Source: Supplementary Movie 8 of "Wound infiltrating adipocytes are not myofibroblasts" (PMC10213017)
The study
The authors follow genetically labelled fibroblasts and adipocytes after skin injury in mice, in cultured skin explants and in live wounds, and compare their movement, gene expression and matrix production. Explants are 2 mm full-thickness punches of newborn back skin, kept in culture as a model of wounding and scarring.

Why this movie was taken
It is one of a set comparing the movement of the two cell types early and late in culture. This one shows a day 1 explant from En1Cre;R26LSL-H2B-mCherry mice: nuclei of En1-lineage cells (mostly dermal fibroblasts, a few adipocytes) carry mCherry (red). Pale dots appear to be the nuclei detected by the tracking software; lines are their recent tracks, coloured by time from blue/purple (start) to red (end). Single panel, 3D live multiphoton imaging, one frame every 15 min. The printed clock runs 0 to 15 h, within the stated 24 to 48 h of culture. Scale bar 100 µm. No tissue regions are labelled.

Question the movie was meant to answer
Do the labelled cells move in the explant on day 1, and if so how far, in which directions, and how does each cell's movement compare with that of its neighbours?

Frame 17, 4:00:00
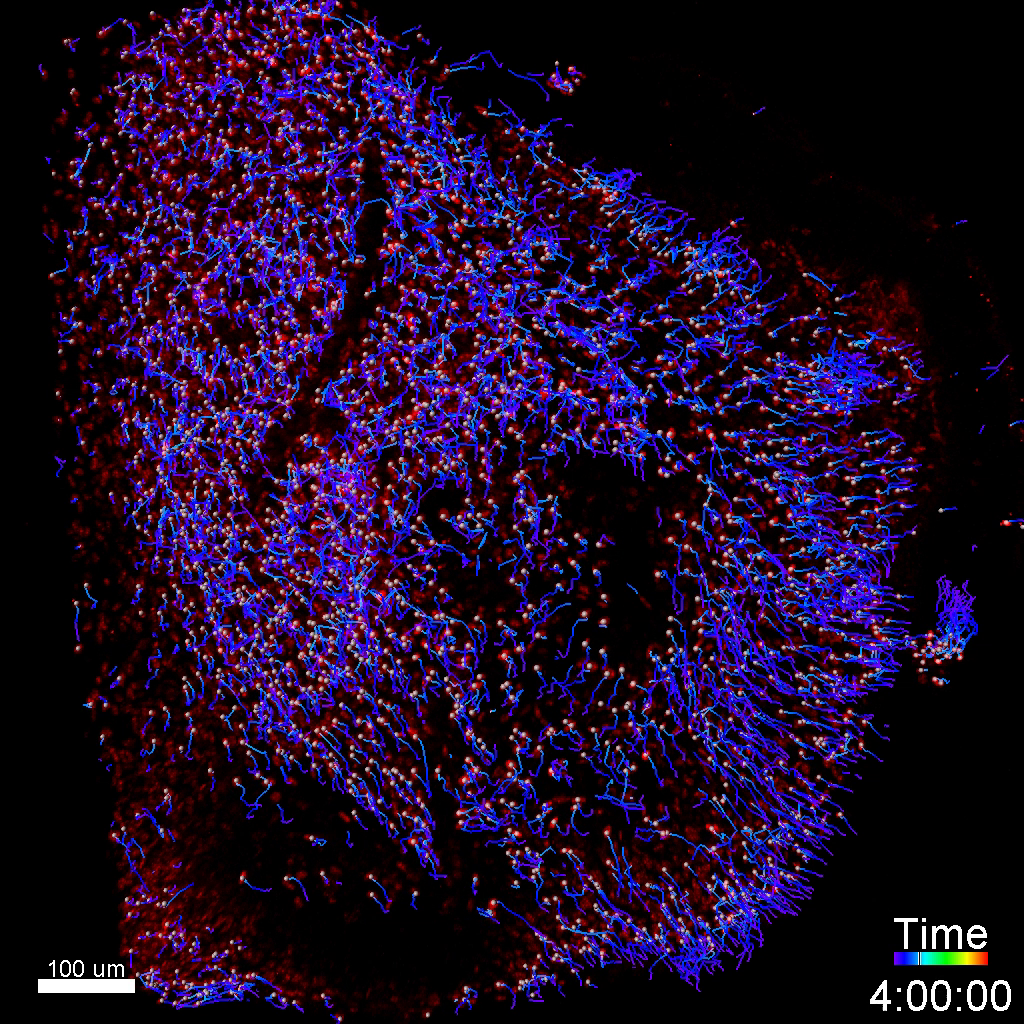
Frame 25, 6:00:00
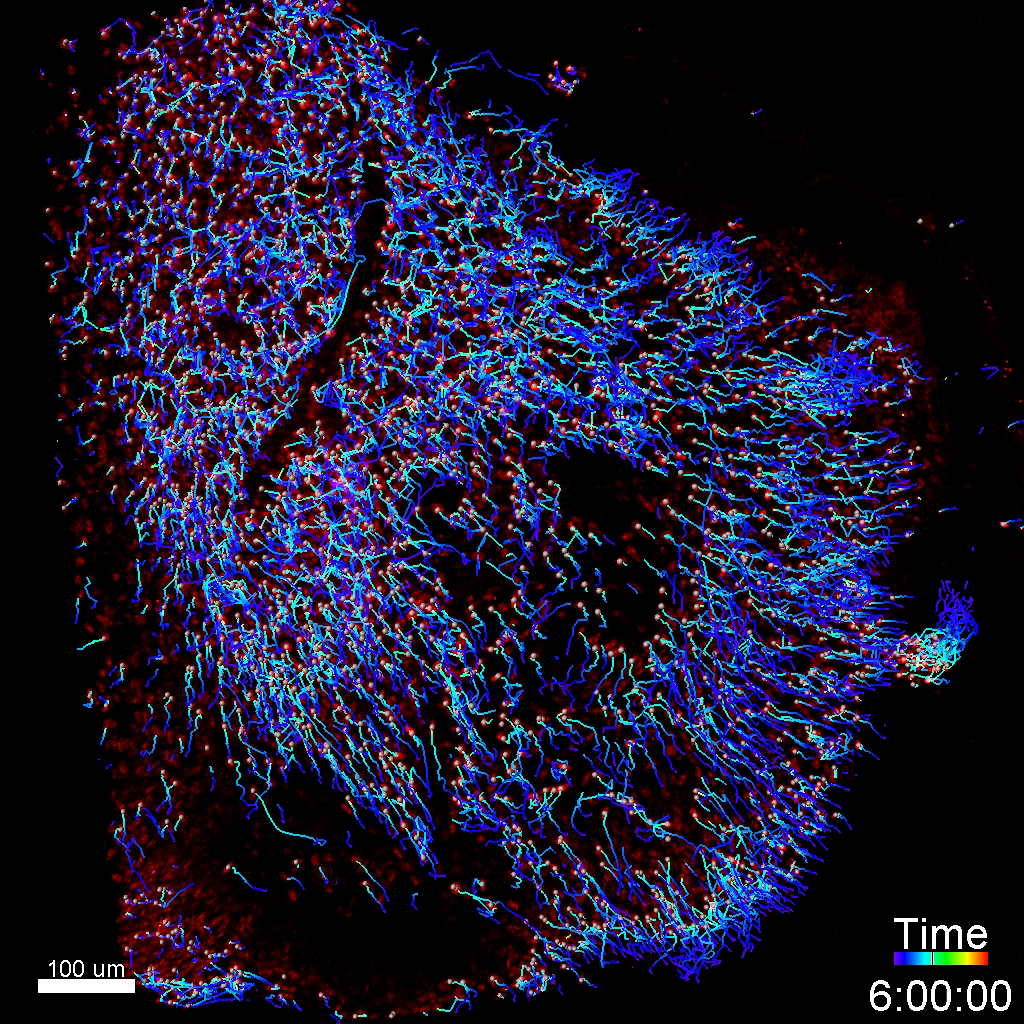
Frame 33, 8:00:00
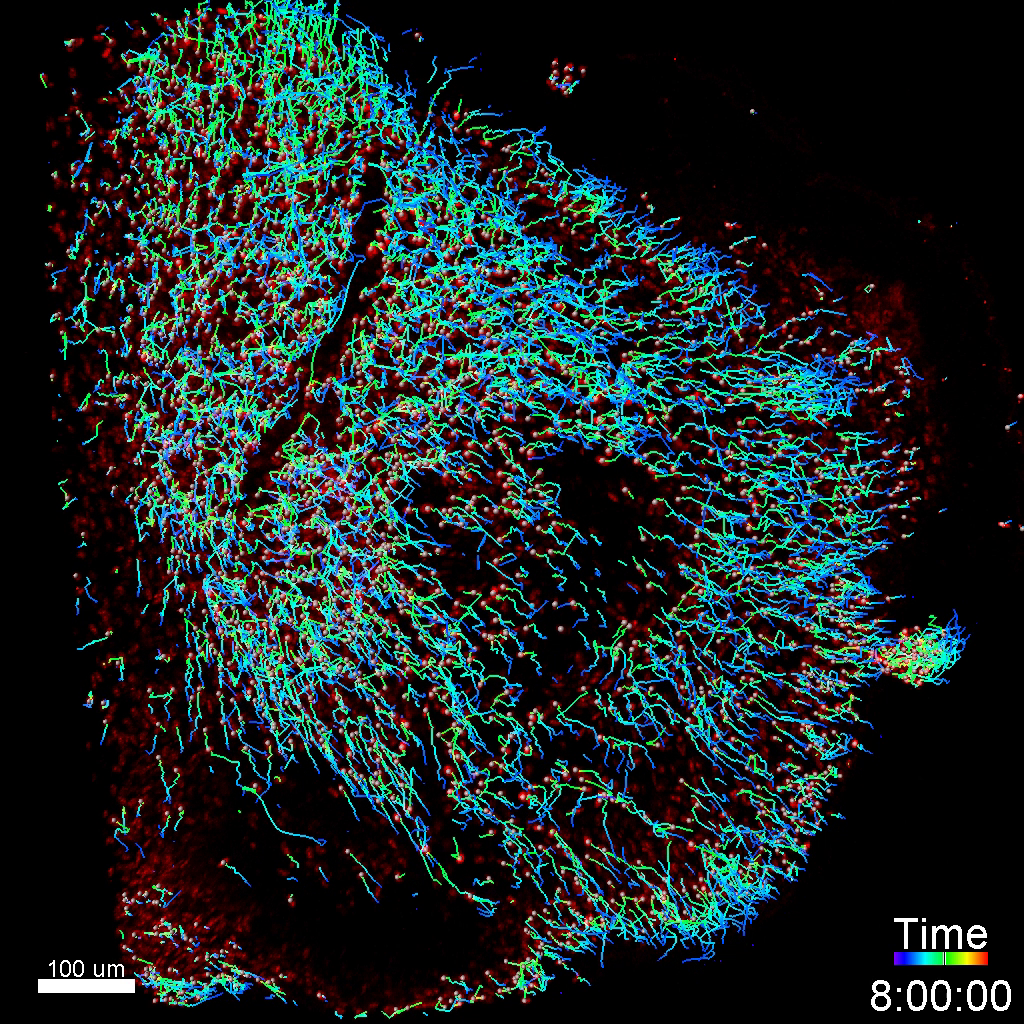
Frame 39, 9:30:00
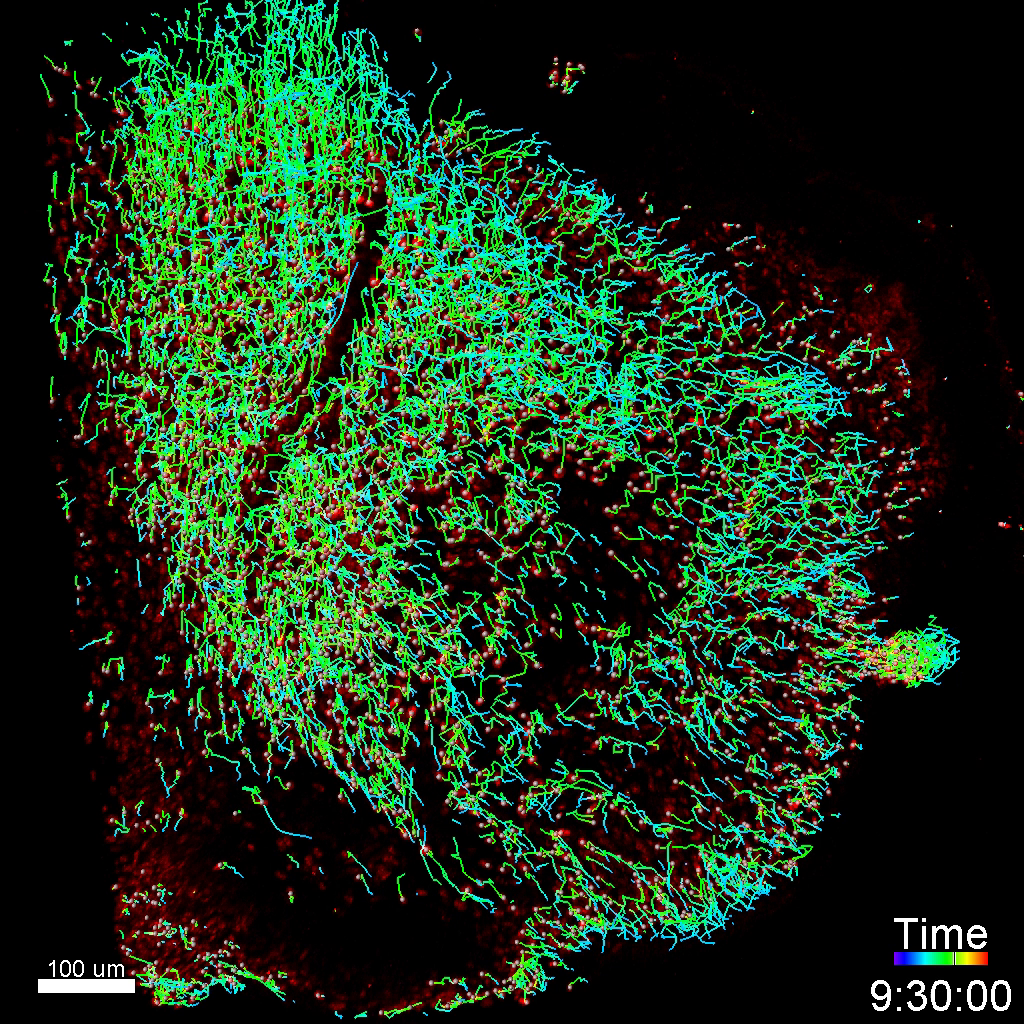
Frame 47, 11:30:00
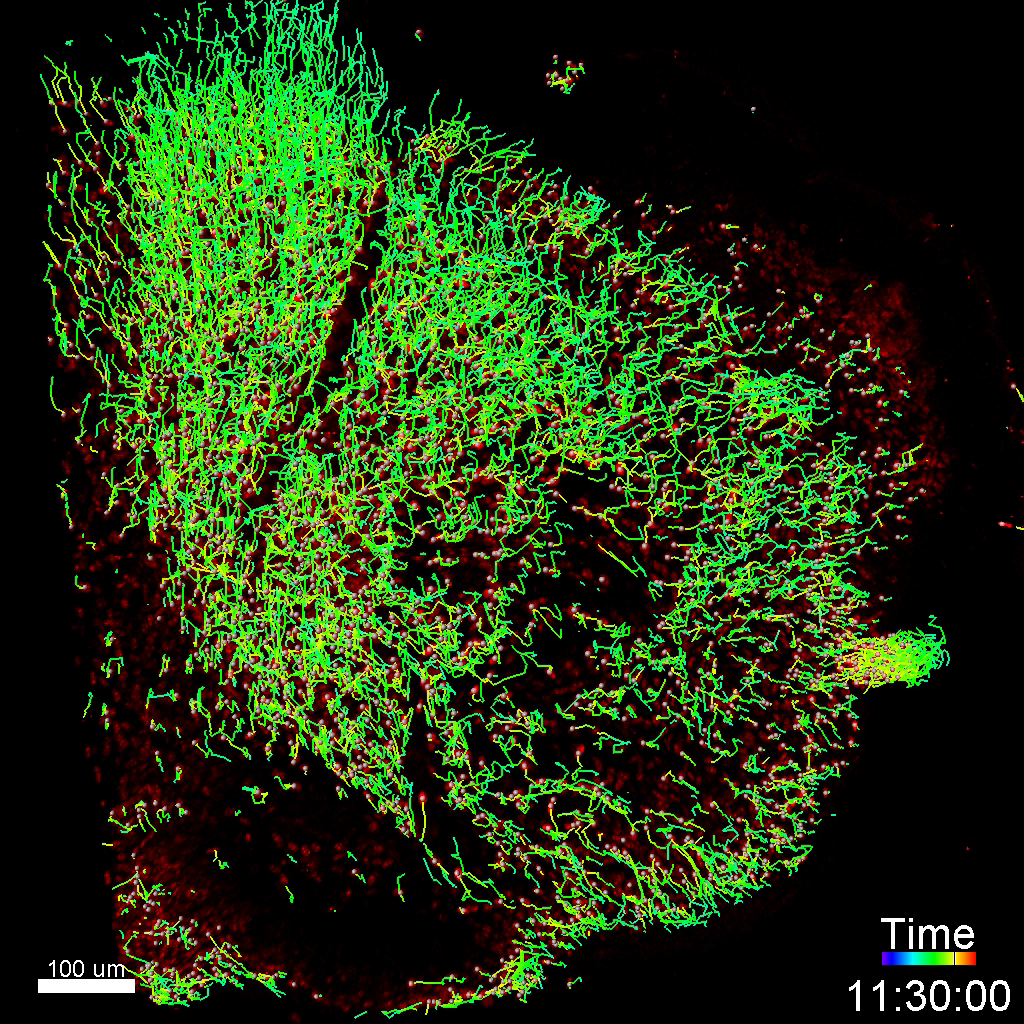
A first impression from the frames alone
The dense side slips as one sheet with a steep strain gradient, while the opposite rim stays on its slow course. Seen: between about 7:45 and 8:30 long parallel tracks appear through the whole dense side. They are longest at the upper end and shorten toward the lower half. The far rim and the small cluster beyond the oblique edge are not displaced. Inference: because displacement falls along the sheet, the tissue was compressed or bent lengthwise, not merely translated. The speed and simultaneity fit release of stored tension or loss of attachment better than crawling. An external disturbance remains possible. Movement statistics for day 1 fibroblasts would be dominated by this one event if it were not removed.

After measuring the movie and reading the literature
Contracting skin piece suddenly slips from one end
Eight hours into a recording of one cultured piece of newborn mouse skin, one end jumps inward as a continuous sheet by up to about 30 micrometres in 15 minutes while the opposite rim stays still, and a second slip follows near 14 hours; the pattern looks like a held end of a contracting tissue letting go, but the cause was not tested.

Untested first: there is no killed or contractility-blocked explant, no collagen channel and no depth, so what drove this movement is inference, and it rests on one explant.

What is seen is firm. Punched newborn skin contracts in culture. Between 8:00 and 8:15 one end of this piece jumps inward. In the lower and central tissue 110 of 130 matched blocks move down; in the opposite rim 0 of 40 move more than 2 px. Displacement falls smoothly from about 30 µm near the upper end to about 1 µm at the bottom, and a smooth surface predicts it well, so the tissue moves as a sheet. A cluster outside the tissue stays fixed, which makes a stage jump very unlikely. The first reader understated the extent: the centre moves too. A second slip of the same domain, in a new direction, comes at 13:45 to 14:00. In the upper dense side, where the slip is largest, only 31 of 56 blocks could be matched.

A let-go of a held end fits best, about 65%. Beforehand the rim and lower tissue creep inward while the upper end stays nearly still. Movement begins at that end a frame early: 47 of 53 upper blocks against 22 of 138 lower ones. It then dies away over about an hour. In the first slip 36 of 37 lower blocks reverse their earlier creep; in the second, 29 of 36. Against it, the slip is not a mirror image of the creep (r = -0.16 vertically), recovery is uneven, from 19 of 28 px to 6.5 of 37, and an outside knock that freed the end cannot be excluded. Crawling is unlikely at about 2 µm/min against 0.04. 'Compressed or bent' stays open: explants also dome in depth.

It is not general: 0 of 4 other movies show such a slip, although three settle quickly at the start. The paper mentions contraction but no slip in what I read, and states that no data were excluded. Its day 1 fibroblast speed plot has no peak at 8 h, so the concern about published statistics is not supported; I cannot tell whether this movie is in it.

Anchored fibroblast gels retract fast then slowly when released, and this explant system is known to contract. What is left is a spontaneous, mapped, two-step example in skin, perhaps caused by mounting. Its use is a caution: long parallel tracks at 8 h and 14 h in this movie mostly show tissue carrying cells.

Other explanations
1. External disturbance (medium, bubble, gel crack) moving the loose part: about 20%. For: agarose embedding in an incubation chamber; two discrete events with different directions. Against: onset largest at one end one frame early, about 1 h decay, and 36 of 37 lower blocks reversing prior creep. It may also be the trigger that freed the end, and no test here separates these.
2. Active synchronous contraction or crawling of fibroblasts: about 8%. Against: peak about 2 µm/min against a 0.04 µm/min tissue-level baseline, simultaneous over hundreds of µm. No inhibitor test exists.
3. Curling of the free end in depth: could account for part of the displacement under any cause. Supplementary Fig. 2a shows a day 5 explant domed in 3D, and human explants contract and curve. Not testable here.
4. Stage, tile or focus jump: about 2%. Against: cluster and rim fixed, 0 of 40 rim blocks, smooth gradient.
5. Display or tracking artefact: about 1%. Nuclei measured with tracks masked; but upper-block coverage is incomplete.
Other or undetermined: about 4%.

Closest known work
Nearest: PMC6650198 (opened by passages): fibroblast collagen matrices recoil in a fast then slow phase when deliberately released from anchorage. Same: fast-then-slow retraction. Differs: gel, experimental release, diameter measure. What remains new: spontaneous, stepwise, one-ended slip in a native skin explant, with a displacement map.
PMC7648088 (opened by passages): same explant system and nuclear reporter; progressive collective fibroblast movement that contracts skin; explants contract and curve. No sudden slip in the passages read.
PMC6498124 (opened by passages): strain stored in cell-made collagen, in a scaffold, only after 14 d (none at 3 and 7 d, so it does not support collagen storage by day 1).
Not opened, abstracts only: PMC9911700, PMC10665192, PMC8396603.

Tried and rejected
Unmasked correlation: false zeros. Whole-field or tile shift: rejected by fixed cluster and rim. Mirror-image recoil: not supported as a pattern, supported only as reversed direction. Nuclear contrast as a depth proxy: uninformative. First run on other movies gave no output; repeated on a coarser grid. Movie 2: no block shift above 3 px, weak test. Searches for a skin-explant precedent of slip or a tracking correction found none in the titles and abstracts returned. Correction to my first version: the minor late step belongs to Movie 9, not Movie 7.

